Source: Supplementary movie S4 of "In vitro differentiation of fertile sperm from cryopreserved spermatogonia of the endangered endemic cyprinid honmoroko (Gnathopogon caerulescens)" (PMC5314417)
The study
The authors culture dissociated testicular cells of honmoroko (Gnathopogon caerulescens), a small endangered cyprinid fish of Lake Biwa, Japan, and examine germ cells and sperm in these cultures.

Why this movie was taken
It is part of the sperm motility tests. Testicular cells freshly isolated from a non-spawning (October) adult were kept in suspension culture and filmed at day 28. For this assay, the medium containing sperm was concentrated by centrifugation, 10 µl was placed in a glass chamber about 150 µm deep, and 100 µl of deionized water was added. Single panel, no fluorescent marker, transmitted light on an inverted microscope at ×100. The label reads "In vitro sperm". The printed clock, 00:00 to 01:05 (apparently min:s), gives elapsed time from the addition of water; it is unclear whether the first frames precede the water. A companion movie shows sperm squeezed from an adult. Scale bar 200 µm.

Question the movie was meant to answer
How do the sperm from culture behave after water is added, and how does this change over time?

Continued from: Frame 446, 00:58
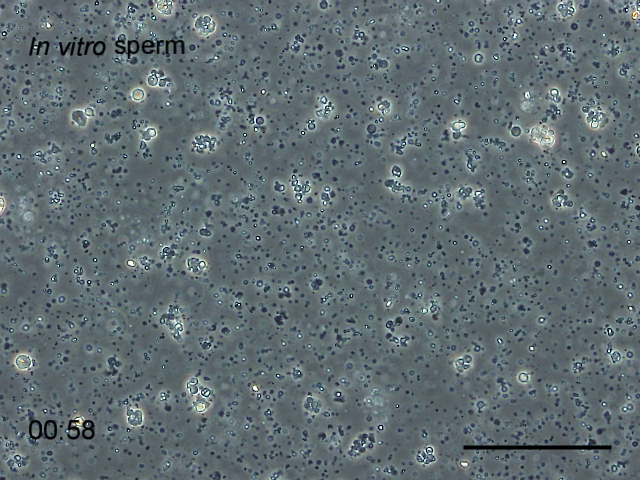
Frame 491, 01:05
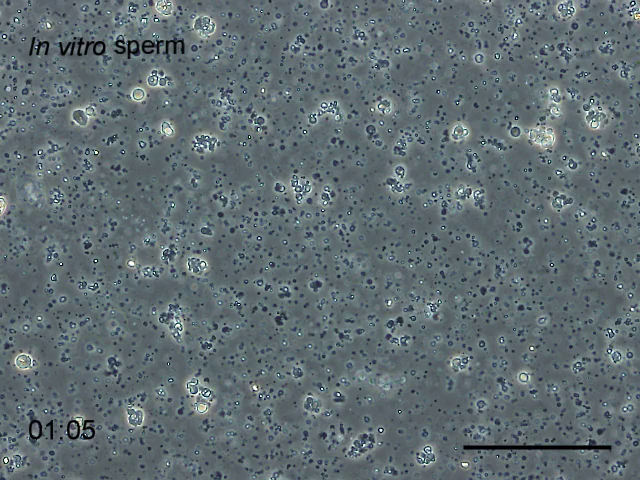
The culture has become nearly quiet as the film ends at 65 seconds, with only slow turning of cell groups left. Active patches cover only about 3–4% of the field, close to the level before the surge, and about 4% of small bodies still stray more than 6 µm in two seconds. A rare bright speck still moves at about 65 µm/s near 01:01. This fade over a minute fits the usual time course in other cyprinids, where ATP depletion and swelling stop the flagellum.

The ruptured cell's partners now change as well: from about 01:00 one loses its bright interior and becomes a broad ring with a darker, mottled centre, while a small bright cell remains at its side. Water entry or a second rupture could explain this, though the group also seems to turn.

A round refractile cell with a smaller body attached becomes teardrop-shaped by about 01:01, then drifts on with little further change. It travels about 27 µm in seven seconds, and rotation of an adhering pair explains this better than swelling. An upright loose group opens into an arch of rounded cells almost in place, suggesting flexible contacts. Most large aggregates persist, so osmotic damage remains selective.

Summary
In cyprinids, sperm stay quiescent in isotonic fluid; dilution hyperpolarizes them and lets Ca²⁺ in, which starts flagellar beating (PMC4749565). Here, 28-day cultured testicular cells receive that trigger. They are almost motionless at first, as lobed aggregates 40–90 µm across among abundant small bodies, probably including sperm. While the clock still reads 00:00, fast flow smears all cells into streaks as water arrives. The current fades and drops to about 1 µm/s near 00:06. Local stirring then remains: patches around clumps shake and turn, covering about a fifth of the field, and a few single specks cross it at about 50–110 µm/s, mostly between 00:14 and 00:24. From 00:23 a tethered group circles a fixed point about every 2.5 s, then slows. This motion, probably driven by sperm, fades steadily to about 3–4% of the field by 01:02. Some larger cells swell or lose refractility, and one probably ruptures within half a second at 00:55.

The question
The movie answers the question in part: cultured sperm probably activate after water and lose most motility within about a minute. The share of small bodies straying more than 6 µm in two seconds is 1% before water, 8% at 00:06, 12–13% from 00:13 to 00:25, 6% at 00:40 and 3–4% after 00:50. Such patchy motion outlasts the current, and the circling group moves among still neighbours, so passive flow is an unlikely cause. Onset cannot be timed, because drift hides swimming before 00:06. Most small dark bodies never swim, and flagella are unresolved, so the motile fraction is unknown. In the companion film, adult sperm start by swimming freely over most of the field, many at 150–200 µm/s around ten seconds, and also fade within the minute. Cultured sperm therefore show a similar decline but far fewer free swimmers, and most of their motion is within clumps.

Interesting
1. Much of the movement comes from groups, not free cells, as in the circling group at 00:23–00:30. Cultured sperm may remain stuck to each other, to Sertoli cells or to debris, because they were never released cleanly from cysts. Confidence is moderate for flagellar drive, low for the cause. Test with high-speed imaging of flagella, a dynein inhibitor, and gentle enzymatic dissociation before dilution.

2. Osmotic tolerance differs between neighbours: one cell ruptures at 00:55 beside two bright partners, one of which changes only after about 01:00. This could reflect cell type, germ-cell stage or prior damage. Confidence is high for uneven timing, low for its cause. Test with a viability dye plus germ-cell and Sertoli-cell markers during dilution.

3. Some groups stay together while bending: a round cell swings around its chain's end near 00:49, and a loose group opens into an arch by 01:05. They could be germ-cell clones with residual bridges or cells reaggregated in culture. Confidence is moderate for adhesion, low for bridges. Test with bridge-protein staining, dye transfer, and mixing differently labelled cells before culture.

